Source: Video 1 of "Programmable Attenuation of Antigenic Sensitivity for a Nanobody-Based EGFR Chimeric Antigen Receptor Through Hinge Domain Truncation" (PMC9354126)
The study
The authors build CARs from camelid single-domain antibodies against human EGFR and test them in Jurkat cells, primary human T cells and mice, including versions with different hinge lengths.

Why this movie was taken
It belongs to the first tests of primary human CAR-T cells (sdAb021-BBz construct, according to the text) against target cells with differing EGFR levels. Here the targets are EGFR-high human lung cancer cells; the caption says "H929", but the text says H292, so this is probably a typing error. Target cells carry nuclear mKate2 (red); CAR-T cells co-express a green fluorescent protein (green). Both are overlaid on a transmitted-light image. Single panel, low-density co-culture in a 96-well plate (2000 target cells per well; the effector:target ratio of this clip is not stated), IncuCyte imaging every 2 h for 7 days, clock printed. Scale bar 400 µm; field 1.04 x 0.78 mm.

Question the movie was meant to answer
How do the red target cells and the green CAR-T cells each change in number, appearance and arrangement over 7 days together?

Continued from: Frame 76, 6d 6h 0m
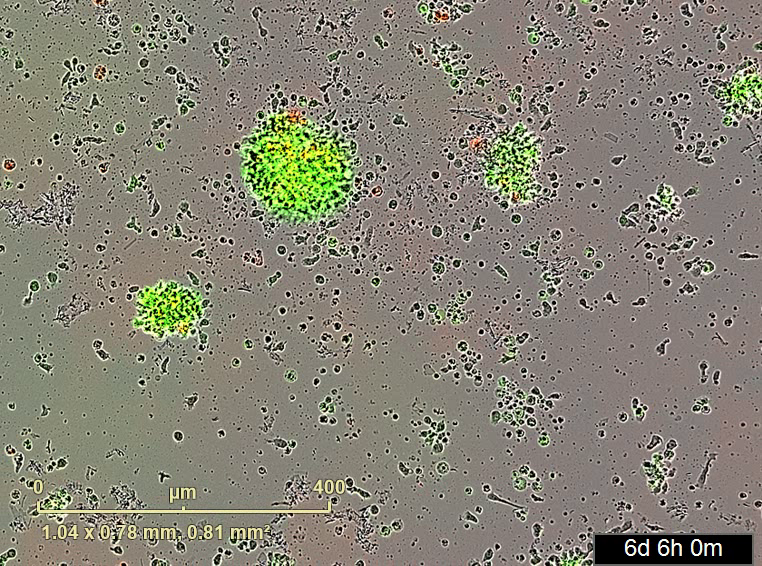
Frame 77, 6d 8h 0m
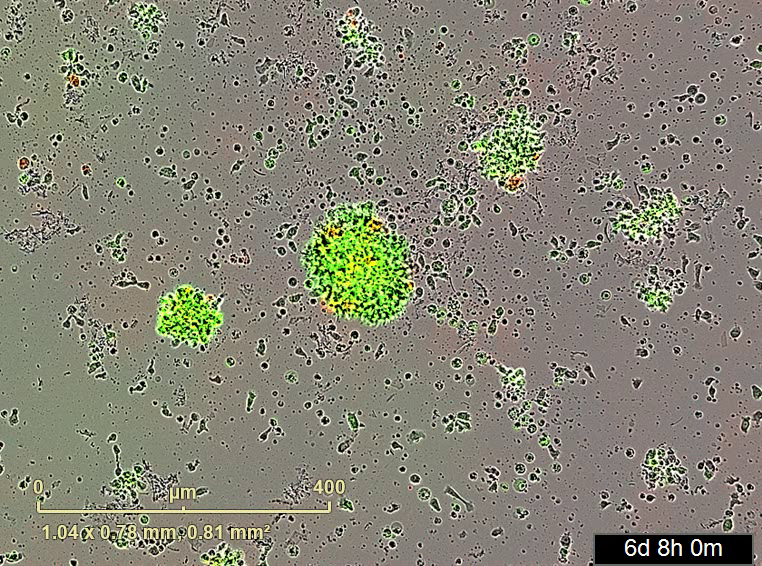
The CAR-T clusters keep holding together and changing position, with no new lysis evident and no spread mKate2-positive target returning. The large cluster travels roughly 150 µm toward the centre at nearly the same overall size, so division is not visibly enlarging it. A small group of mKate2 fragments beside its path barely moves, and the lower-left cluster shifts only about 30 µm, so a uniform current cannot explain the journey. At just over 1 µm per minute, collective crawling is possible, as is local flow acting on a poorly attached mass.

Its mKate2, previously concentrated near the top, now appears in several patches, including the lower edge, consistent with rolling or mixing of remnants among T cells.

The smaller right-hand cluster becomes rounder and more compact, with mKate2 at its lower edge, so my earlier suggestion of loosening looks less likely. A loose GFP-positive cluster farther right is probably the former right-edge one, displaced about 200 µm.

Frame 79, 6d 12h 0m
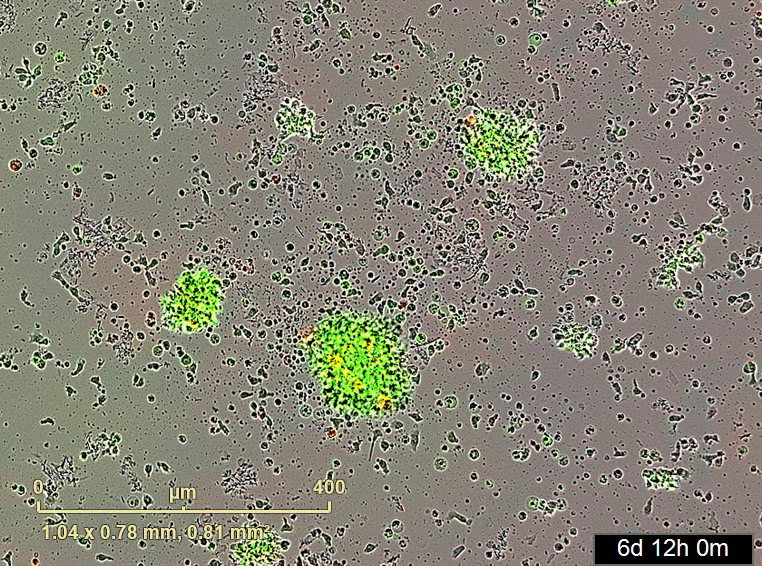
The CAR-T clusters are still fusing and reshaping, with no new lysis evident and no spread mKate2-positive colony regrowing. The right-hand cluster becomes two-lobed at 10 h, as the loose cluster farther right disappears, then rounds into one larger mass by 12 h. Fusion followed by rounding through T-cell adhesion is the likeliest explanation, since division could hardly add a lobe in 2 h. Its mKate2 shifts from the lower edge to the upper left, again suggesting rolling or mixing.

The large cluster bears an mKate2-positive side lobe at 10 h, then lies about 165 µm lower at 12 h, lobe-free and slightly smaller in outline, with mKate2 debris at its flank. It may have absorbed or shed material, but shows no net growth. The left cluster moves only about 20 µm meanwhile, so local flow or uneven attachment fits better than a uniform current. Rounded single cells now fill the large cluster's former position, through shedding or drift.

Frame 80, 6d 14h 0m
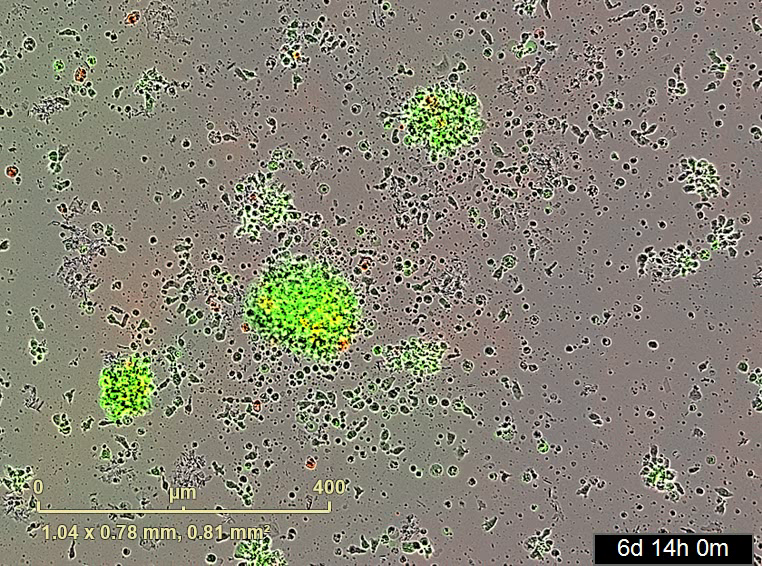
The CAR-T clusters remain cohesive but poorly anchored. They are again displaced as whole units, with no new lysis evident and no spread mKate2-positive target returning. The large cluster moves roughly 110 µm up and leftward with little size change, and its mKate2 patches keep a broadly similar layout. This time it seems to have shifted largely intact, with less sign of internal mixing. The left cluster travels about 150 µm downward, its mKate2 passing from bottom to top as if it rolled. Having barely moved in the previous interval, it was not held by stable attachment, as I had allowed. The right-hand cluster shifts about 85 µm at constant size, while mKate2 bodies near the left edge hardly move. Local currents acting on loose masses are therefore the likeliest cause.

Two loose, weakly GFP-positive clusters now lie near the large one, with many rounded single cells beneath it. They probably arrived from elsewhere, perhaps as antigen-starved or dying T cells; division need not be invoked.

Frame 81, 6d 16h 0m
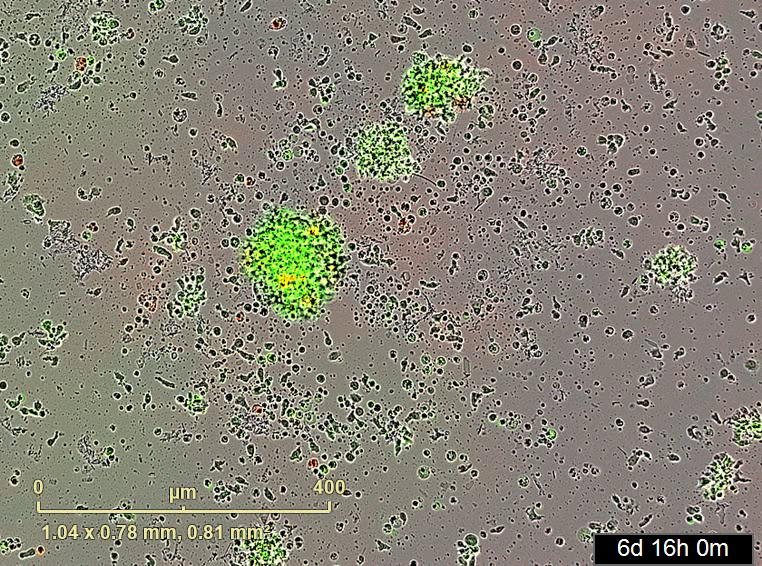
The CAR-T cells still adhere into cohesive groups, now including groups with almost no visible target material, while no new lysis or spread mKate2-positive target appears. The two loose, weakly GFP-positive clusters near the large one are no longer in place. A round, compact one, about 70 µm across with little or no mKate2, now lies between the large and upper clusters, and another group on the right has also become compact. T-cell adhesion could have tightened loose groups, although arrival from elsewhere is possible. Such cohesion makes my suggestion that the loose clusters were dying less convincing, though it does not prove activation or viability.

The large cluster shifts about 70 µm upward without clear net growth. The upper one moves about 50 µm, its mKate2 passing from upper left to the lower edge, as if rolled. The strongly GFP-positive left cluster, which carried only small mKate2 patches, is gone; with no matching gain in the large mass, drift out of view is likelier than fusion. Small mKate2 bodies move much less, again suggesting uneven attachment or local currents.

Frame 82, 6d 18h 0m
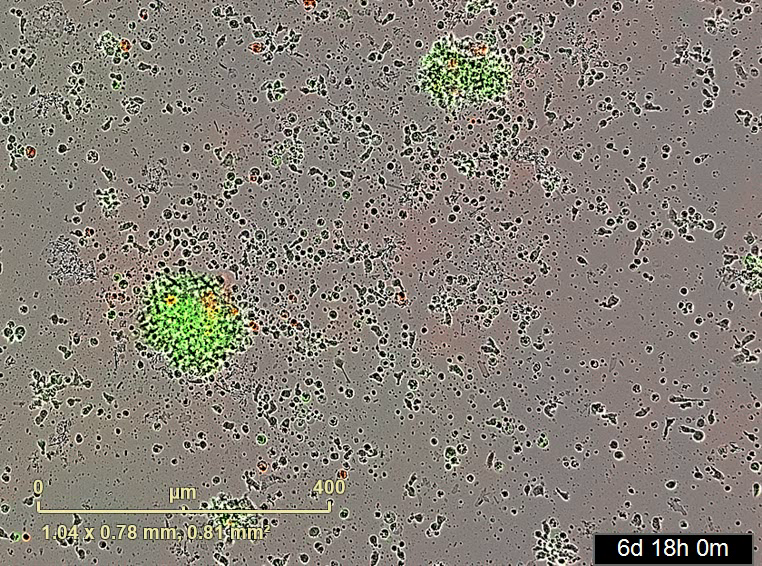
The CAR-T clusters are still cohesive but unanchored, and they are again moved and turned as whole masses, with no clear new lysis and no spread mKate2-positive target returning. The large cluster travels about 160 µm down and leftward with no clear net growth. Its mKate2, previously strongest in the lower interior, now sits in the upper half. The upper cluster shifts about 40 µm, and its mKate2 passes from the lower to the upper edge. Both fit rolling better than new killing. Both clusters' GFP looks weaker, but sharper focus could explain that, so loss of expression is not shown.

Small mKate2 fragments now lie beside the large cluster's right flank, perhaps shed remnants or debris it met on the way.

The compact, mKate2-poor cluster between them is gone, leaving scattered single cells. With no matching gain in either neighbour, drift out of view or loosening is likelier than fusion. If it loosened, the adhesion I inferred last time was weak and short-lived.

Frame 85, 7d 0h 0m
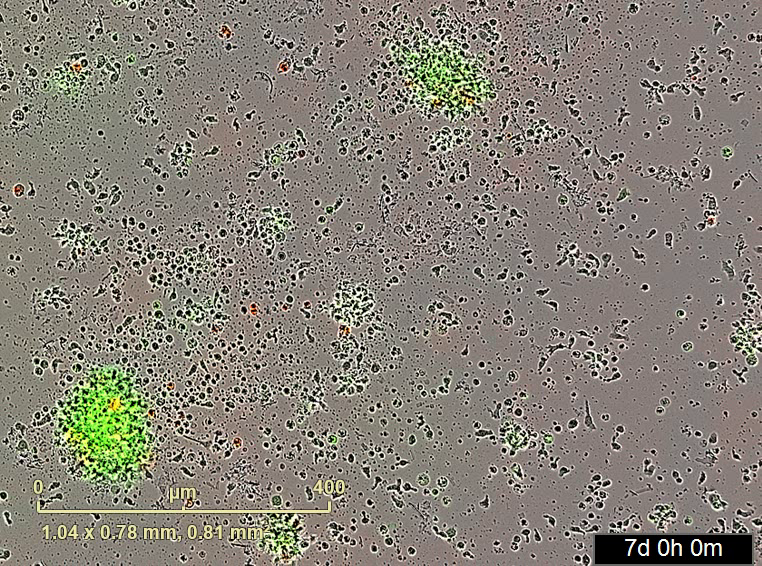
The CAR-T cells end the week still adhering and merging, with no new lysis evident and no spread mKate2-positive target left in view. At 6d 22h a GFP-positive lobe carrying mKate2 abuts the large cluster. By 7d 0h a single oval lies about 170 µm away, brighter and about a fifth larger in outline than at 6d 18h. T cells in two clusters have probably fused and packed into a thicker mass; division could not add a lobe in 2 h. The newcomer may be the left cluster that drifted away earlier. Added thickness and focus can both raise the GFP, and the upper cluster stays dimmer than at 6d 16h, so whether expression changed is left open.

The upper cluster's mKate2 passes to its lower edge, again fitting rolling, while its upper-left margin loosens. In the centre, a weakly GFP-positive group becomes compact beside an mKate2 body.

Over seven days, spread targets gave way to remnants as scattered T cells became large clusters. That fits antigen-driven killing and expansion, although EGFR dependence needs the EGFR-low comparison.

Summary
H292 cells display EGFR, which the CAR-T cells bind through a nanobody. In other systems, 4-1BB/CD3ζ signalling then drives perforin/granzyme killing and T-cell division. At 0 h, rounded targets far outnumber clearly GFP-positive T cells. By 22 h many targets have attached and spread and at least two have divided, while others swell with diffuse mKate2 and vanish, as expected when membranes rupture. Between 26 and 40 h one T cell apparently gives rise to a small cluster, which by 44 h sits on a target that swells by 50 h. From about 2 to 4 days, T-cell clusters repeatedly contact, engulf and dismantle target groups, and the largest intact group is overrun by 3d 22h. By 5d 4h no spread target remains in view. Afterwards the clusters fuse, roll and drift, carrying mKate2 remnants, while many rounded, weakly GFP-positive or unlabelled cells accumulate between them. Fusion, recruitment and division all probably enlarge clusters; late jumps in size mainly reflect fusion.

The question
The movie answers it clearly for appearance and arrangement, but only partly for number. mKate2-positive bodies stay near 30 for the first day, as division offsets death, then fall to a few groups and remnants (3d 12h), with no spread colony left from 5d 4h to 7d 0h. Bright GFP-positive area climbs from almost nothing to about 11,000 µm² (3d 12h) and 18,000 µm² (6d 6h), first as rare singles, then compact clusters, then fewer, larger masses amid many dim single cells. Exact counts are not possible: clusters drift in and out of one field, overlap in depth, and dim T cells resemble debris. The movie alone cannot show that EGFR recognition caused the loss. Companion movies point that way: with EGFR-sdCAR-T cells, Raji lymphoma targets grow into large mKate2-positive aggregates, and with untransduced T cells SKOV3 targets spread to near confluence. Those are other cell lines, though, and MCF7 targets, a line usually described as EGFR-low, also lose ground while GFP-positive clusters grow.

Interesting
Killing time varied greatly. Some targets swelled or fragmented within about 2 to 8 h of contact, whereas one overlapped by a T cell from the start burst only near 32 h, and one contacted at 32 h lasted until about 80 h. Killing may need accumulated hits from several T cells, as shown for cytotoxic T cells on solid-tumour targets, which often survive one-to-one contact (PMC8410835). Moderately sure, because tracking was imperfect. Test with imaging every few minutes, a calcium reporter in targets and counts of attached T cells.

Some targets contracted before or without visible GFP-positive contact, as in the lower-right group from 34 h and the stellate cell at 68–70 h, which then swelled with diffuse mKate2. Secreted IFN-γ or TNF could harm bystanders, but dim T cells or stress could too. Low confidence. Test with cytokine blockade, transwells, EGFR-knockout bystanders and targets cultured alone.

T-cell clusters stayed cohesive and fused after intact targets had gone from view, still holding mKate2 remnants. T-cell adhesion, perhaps LFA-1/ICAM-1, or lingering antigen could hold them. The persistence is well supported; its cause is not. Test by blocking LFA-1, staining for viability and EGFR, and replating dissociated clusters to look for surviving targets.

